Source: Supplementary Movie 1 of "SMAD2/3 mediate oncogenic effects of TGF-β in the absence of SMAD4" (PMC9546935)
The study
The authors work with human pancreatic ductal adenocarcinoma cell lines that lack SMAD4, and test what the related signalling proteins SMAD2 and SMAD3 do when the cells receive the growth factor TGF-β. They compare control cells with cells in which SMAD2 and SMAD3 are knocked out, using migration, invasion, gene expression and cell shape.

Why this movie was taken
It accompanies bright-field images of cells cultured for 5 days with or without TGF-β. It shows BxPC-3 cells (human, naturally without SMAD4) after TGF-β treatment. The file's description does not say control or knockout; control cells are likely but not confirmed. There is one greyscale transmitted-light panel with no visible fluorescent marker, so grey levels do not report any particular protein. The file has 97 frames. No clock is visible in the first or last frame, and the frame interval and total duration are not given. Scale bar 100 µm.

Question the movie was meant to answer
How do the shape, movement and cell-to-cell contacts of BxPC-3 cells behave over time under TGF-β?

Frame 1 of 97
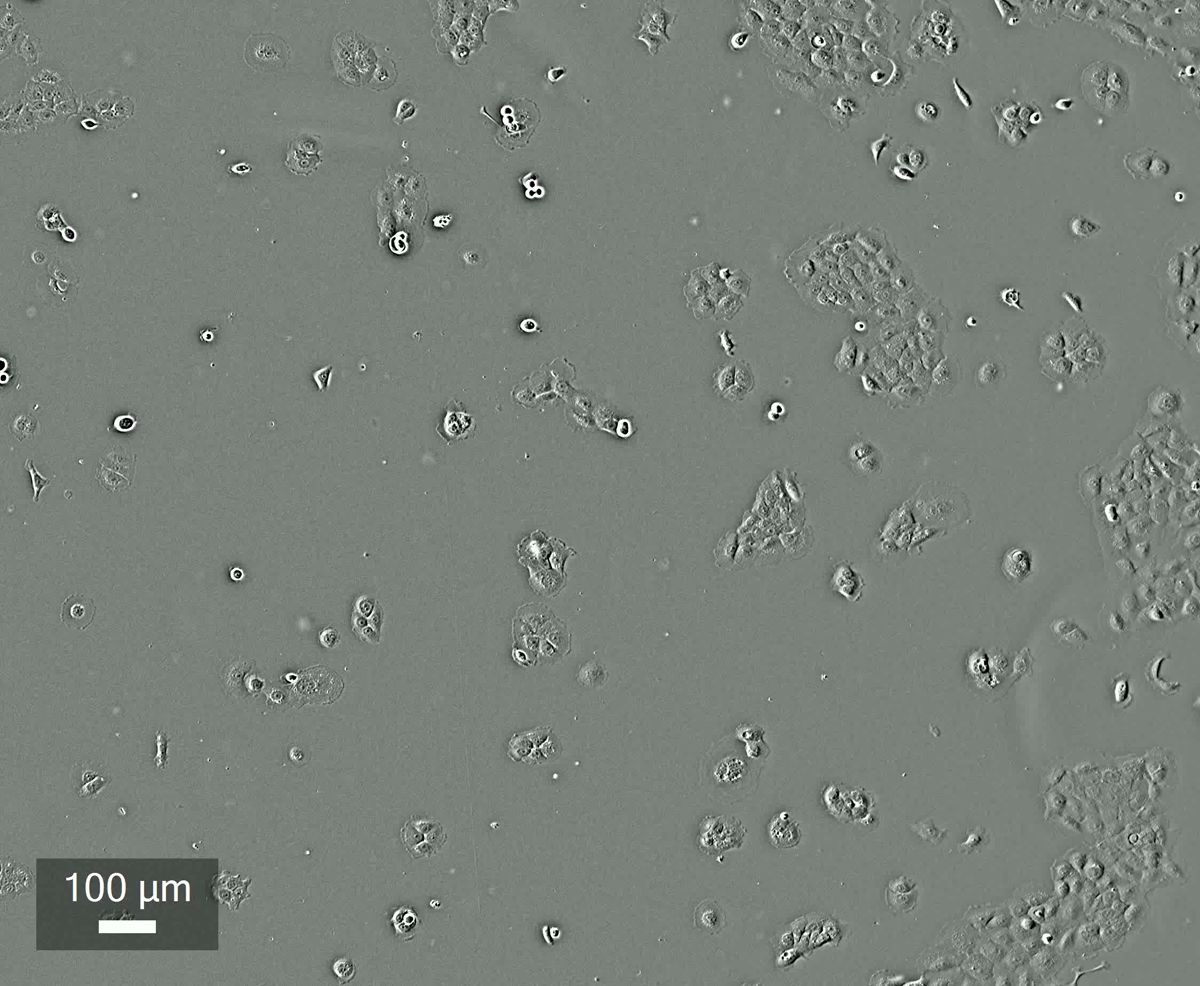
BxPC-3 cells are pancreatic cancer cells that keep an epithelial habit: neighbours bind one another through junctions, typically built on E-cadherin, and grow as flat islands whose outer cells push out lamellipodia. TGF-β normally activates receptor kinases that phosphorylate SMAD2 and SMAD3, which join SMAD4 to regulate genes, including those that loosen junctions and promote migration in epithelial-mesenchymal transition. These cells lack SMAD4, so any response must come from SMAD2/3 acting without it or from non-SMAD routes such as MAPK or Rho GTPase signalling. The movie tests whether the islands hold together, spread or scatter; on its own it cannot assign a change to SMAD2/3, especially as the genotype is unconfirmed.

At the start, the population is sparse and mostly cohesive. Large islands hold closely packed polygonal cells, and many smaller groups of two to about ten cells, probably young colonies, share tight borders. Thin, ruffled skirts ring many groups, showing that edge cells are spread on the substrate with room to advance. A minority are single: some flattened, a few spindle-shaped, others rounded and refractile, which could be dividing, weakly attached or dying. Cell-cell adhesion therefore still dominates, though how long TGF-β has already acted is unknown.

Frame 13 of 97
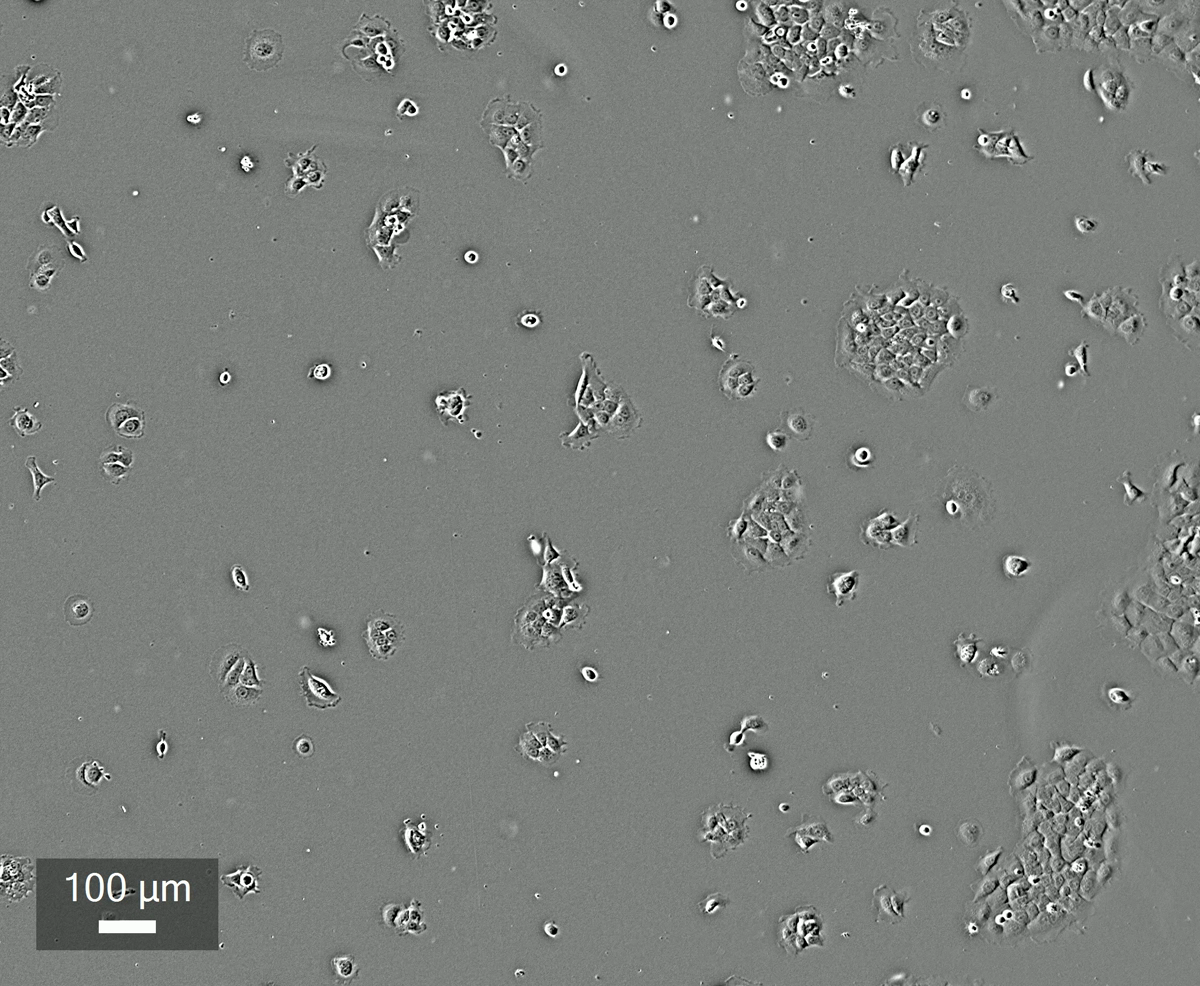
The islands are pulling themselves together rather than scattering. The elongated, two-lobed island became oval within about three frames, then a nearly round disc, while its footprint shrank by about 30%, from roughly 60,000 to 42,000 µm². The large island near the lower edge drew in its long tail to form a compact block. Cells stayed attached while they changed position, so junctions are holding under load. Probably actomyosin tension, passed from cell to cell through those junctions, shortens the free edge, much as surface tension rounds a droplet. Rounding alone would not shrink the footprint, so the cells probably also drew in their spread skirts and thickened. Coordinated crawling of edge cells could contribute to the shape change.

Smaller groups are more changeable. A loose central chain gathered into a triangular cluster and two neighbouring groups came into contact, yet one broad, flat cell separated from its cluster. One tight, rounded doublet spread into a flat pair within a few frames, consistent with a division just completed. Contacts therefore form and break, but no general dispersal is visible. Without an untreated comparison, this compaction cannot be credited to TGF-β; it may be ordinary BxPC-3 colony behaviour.

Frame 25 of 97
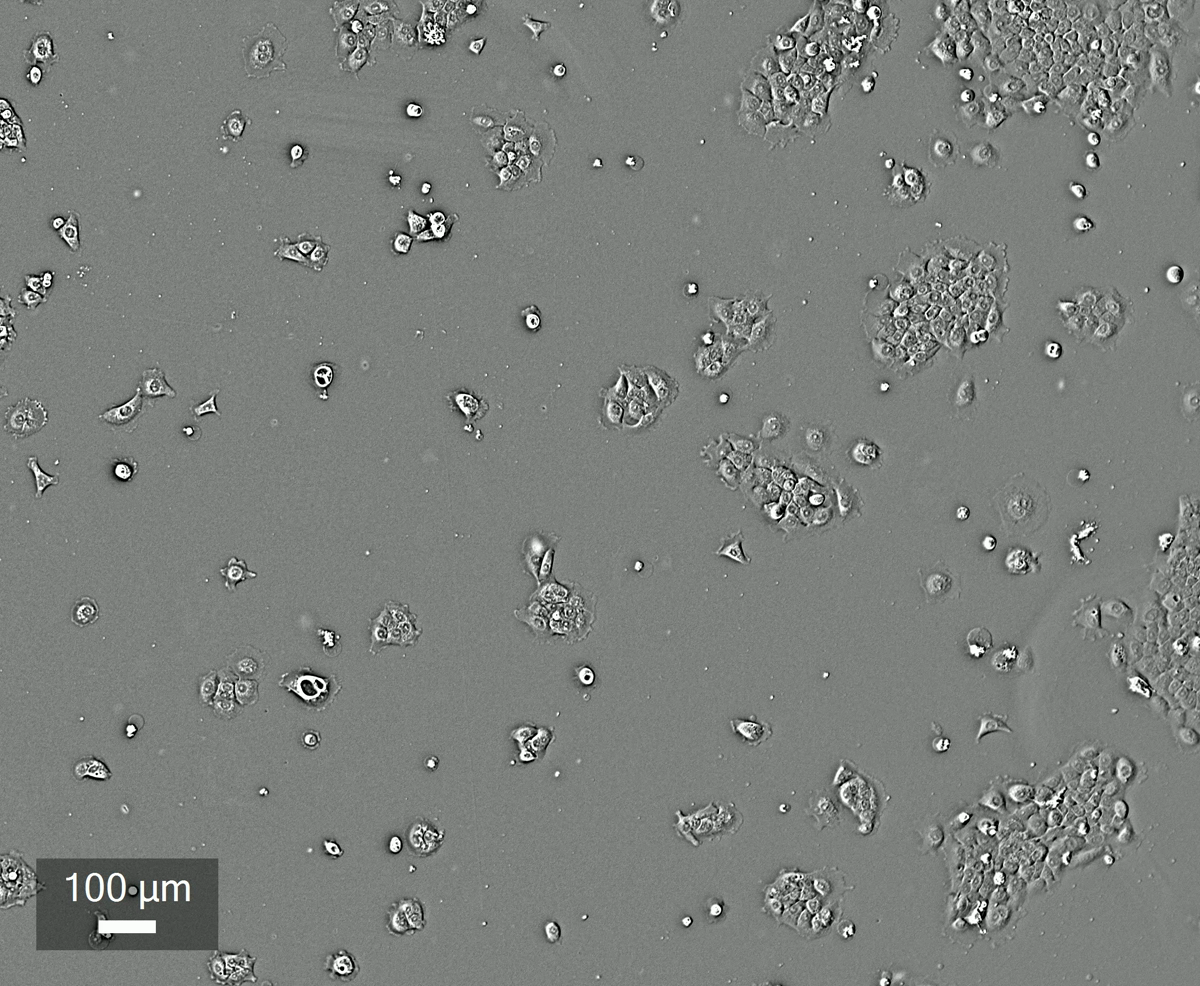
The islands are now remodelling by fusing and by shedding cells, with junctions forming, holding and giving way at the margins. The mid-sized island merged with the small cluster beside it early in the interval, and the joined cells then moved as one sheet. Its trailing corner stretched into a tail, and the end cell broke free as a lone triangular cell, probably because its own traction outpulled its junctions. The large lower island also released an edge cell, while the loose triangular cluster closed into a smooth oval.

The earlier compaction is not sustained: the round island has become irregular and shifted sideways, the lower block has swung to a slant, and the area covered by cells across the view rises by roughly a quarter. Protrusive crawling is therefore competing with cortical tension. Part of the gain is the upper-right island, which advanced about 100 µm, through migration, absorption of neighbours or proliferation, which its cropped view cannot separate.

Some cells are probably dying: one became a fragmented, bright remnant, and similar bright material sits on islands. Cohesion still dominates.

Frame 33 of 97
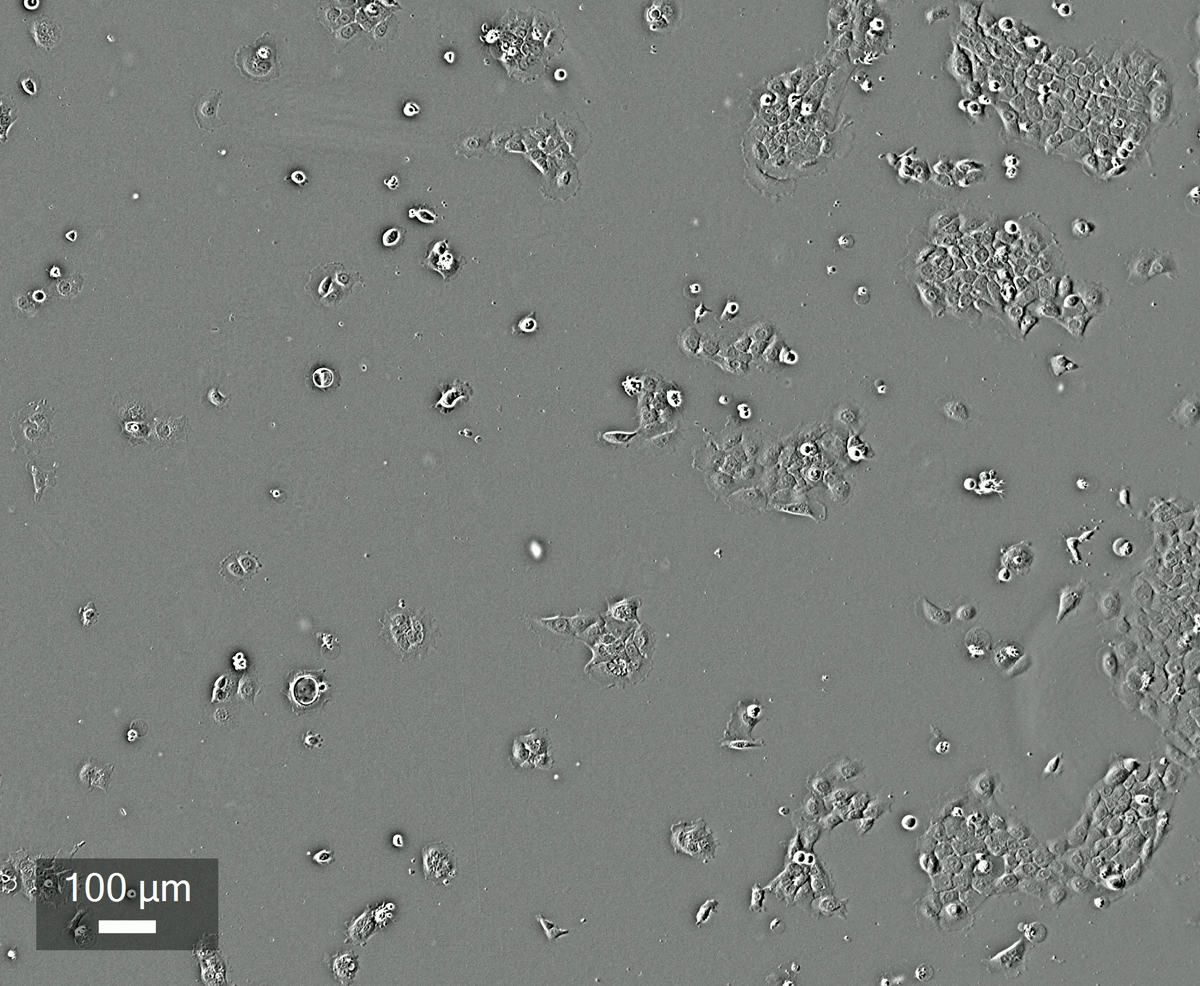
The BxPC-3 islands are exchanging partners, with new contacts forming while older ones stretch thin. The round island and the small rosette beside it closed the gap and joined late in the interval, and the rosette's cells now form a pointed corner of the larger sheet. The lone triangular cell I described as breaking free appears to have returned: it became a spindle, changed shape again and settled along its parent island's edge, so that detachment was temporary. Individual motility therefore coexists with junctions still competent to re-form, unlike a stable scatter.

The large lower island thinned at its waist into two lobes linked by a narrow bridge, probably because cells on either side pull apart faster than neighbours rearrange. The formerly smooth oval cluster also loosened.

A broadly spread lone cell abruptly collapsed into a blebbed, refractile remnant, consistent with apoptosis. Without a control, neither death nor remodelling can be attributed to TGF-β.

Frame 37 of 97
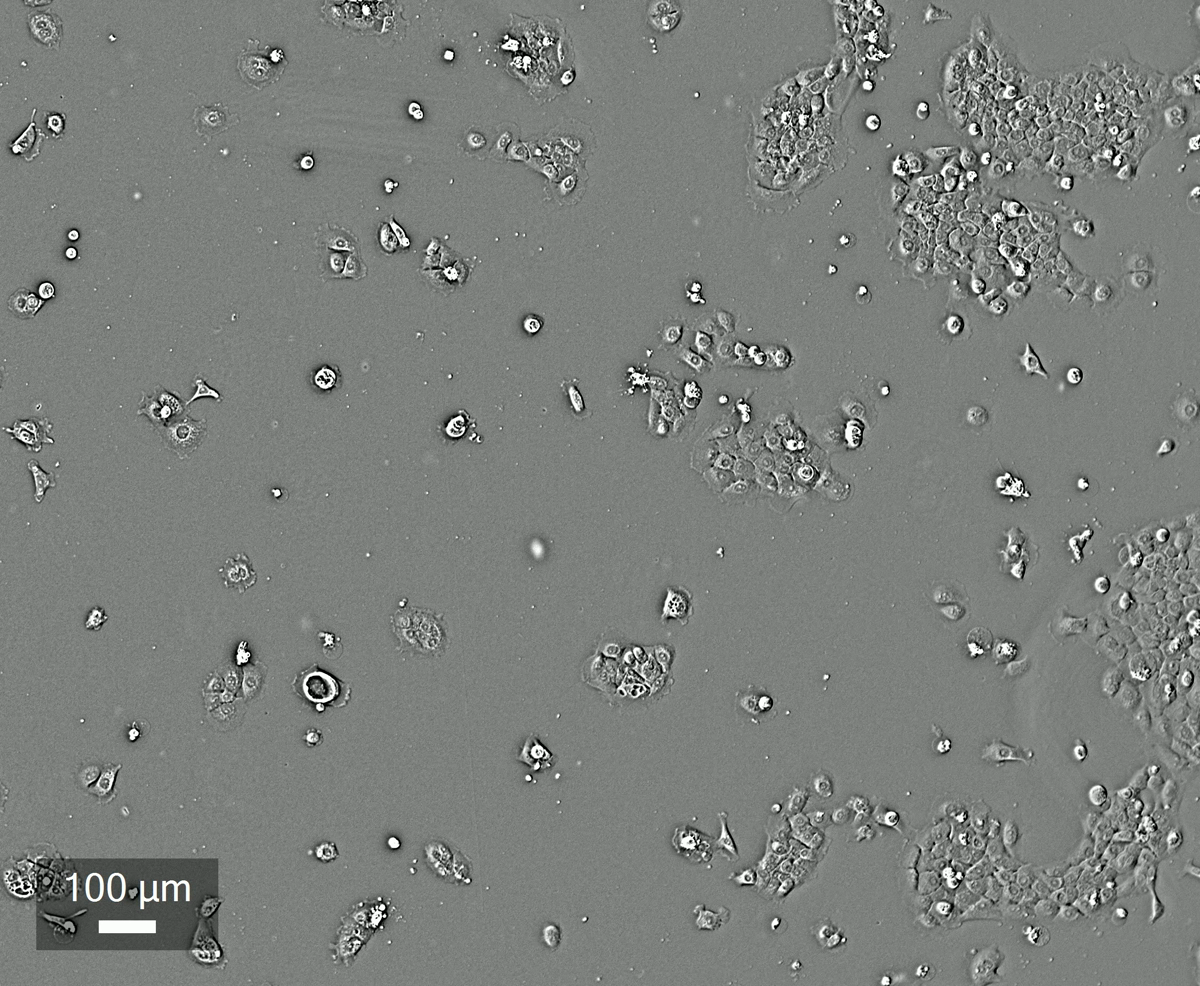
The BxPC-3 islands are still growing by capture as well as by any division. The loose strip of cells lying between the two upper-right islands broke up, and most of it touched the lower of the two, then became part of its sheet within a few frames. That island now spreads up to the margin of its larger neighbour, though I cannot tell whether they have joined. Its opposite side thinned into a tapering arm with rounded cells at the edge. Newly formed junctions probably let the captured cells pull on the sheet, but independent crawling would look similar.

The two-lobed lower island did not split at its waist: its bridge is now a broader band, so the thinning I noted was not the start of fission. The central cluster, by contrast, drew in its side arm, compacted, and lost one cell, which rounded up beside it. Adhesion and shedding still coexist, with no general scatter.

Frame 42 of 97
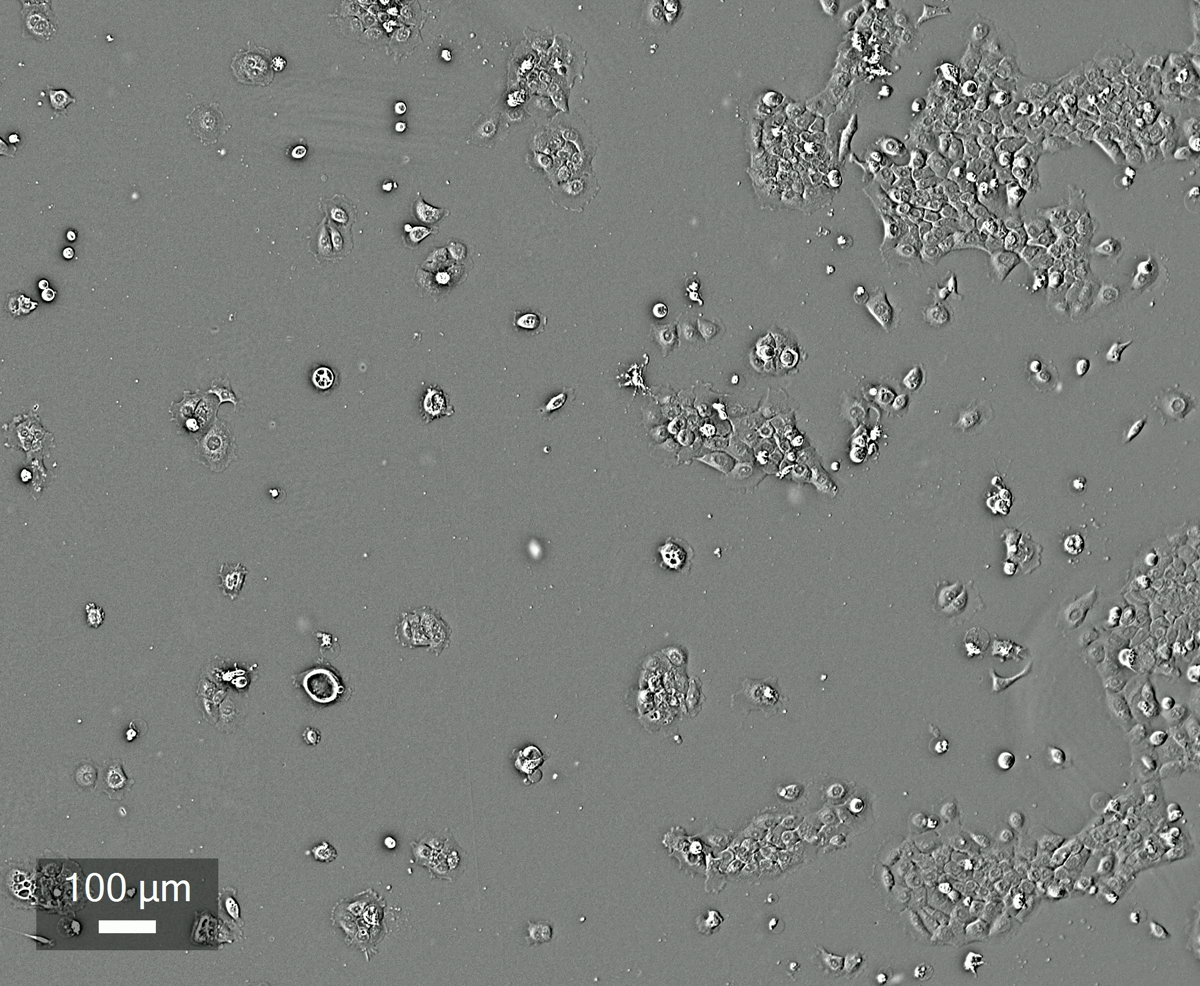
The BxPC-3 islands are fusing and shedding cells at the same time. The two upper-right islands, whose contact I could not settle before, now form one continuous sheet around an open bay. The central island likewise absorbed the strip of cells beside it early in the interval, becoming elongated.

From the merged sheet's lower edge, a short chain stretched out, broke away and separated into spindle-shaped or polygonal cells. At least two appear to cross the gap to the small cluster beside the central island, so shed cells can be motile and may reattach elsewhere. The edge they left then drew into smooth concave arcs between pointed cells, which suggests contractile tension along the margin, probably actomyosin, held at adhesive anchor points.

This is the clearest small-group detachment so far and resembles partial scattering, but most cells remain in sheets. A lasting mesenchymal change, or a TGF-β cause, is not shown.

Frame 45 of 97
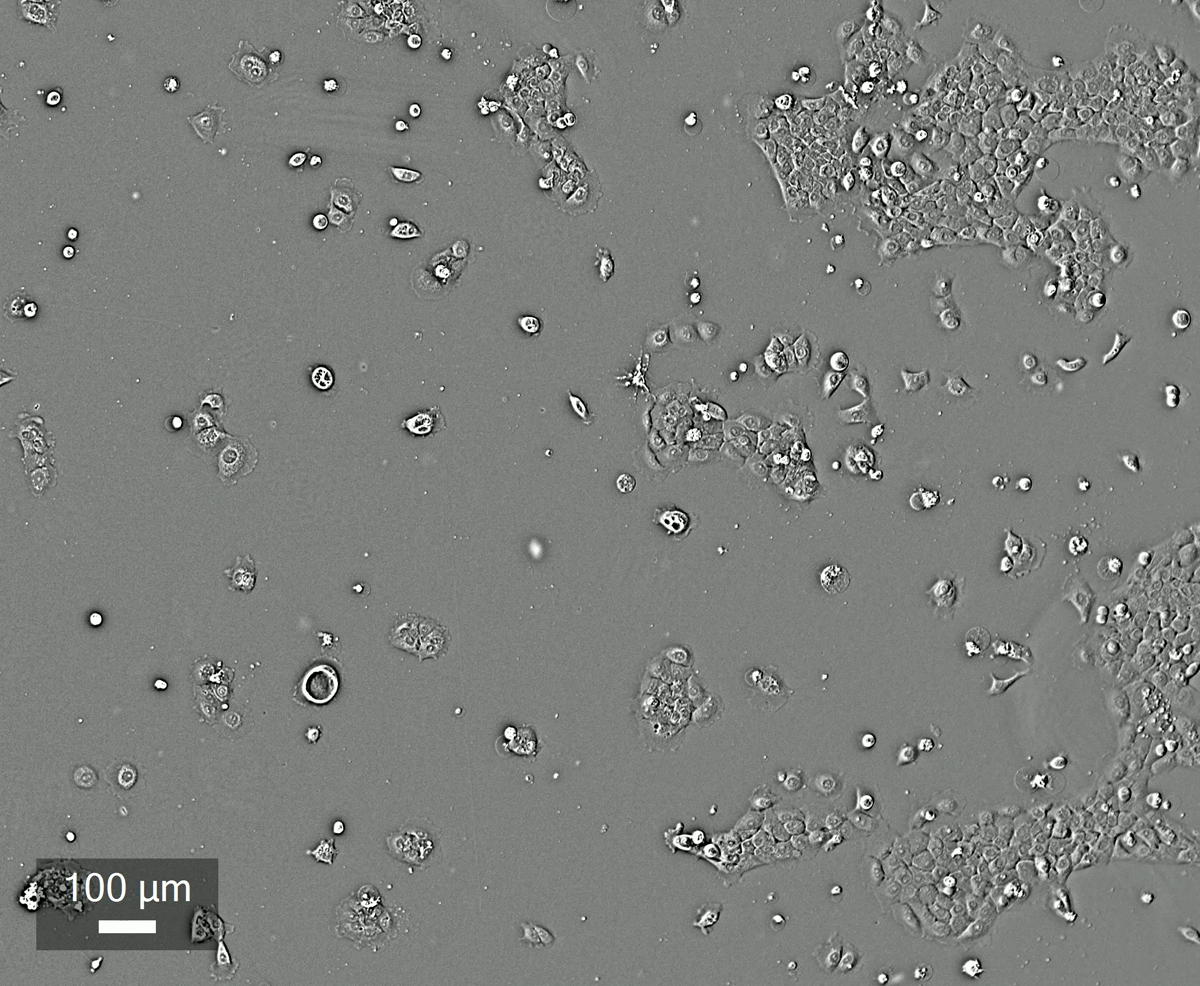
The BxPC-3 sheets are still joining, and one lone cell now appears to divide. The upper-right sheet fused with the separate block beside it: the cleft, which held a spindle-shaped cell, stayed open for most of the interval, then closed along most of its length late as cells entered it. The seam is not yet a tight mosaic, since a smooth pocket and loosely packed spindle or flat cells remain along it. Junctions there are probably still re-forming, while the block on the far side keeps its packed polygons and a straight outer edge, as if tension draws that margin taut. Beside the lower-right sheet, the smaller island also narrowed its gap.

Below the merged sheet, shed cells still switch between spindle and polygonal shapes and remain apart, while those near the central island opened from a compact group into a loose arc. The central island withdrew its pointed tail and became more two-lobed. Near the field edge, a spread cell rounded up, then became a close doublet, consistent with mitosis; division therefore probably adds cells alongside fusion. Partial scattering persists beside growing cohesive sheets, and TGF-β's contribution remains untested here.

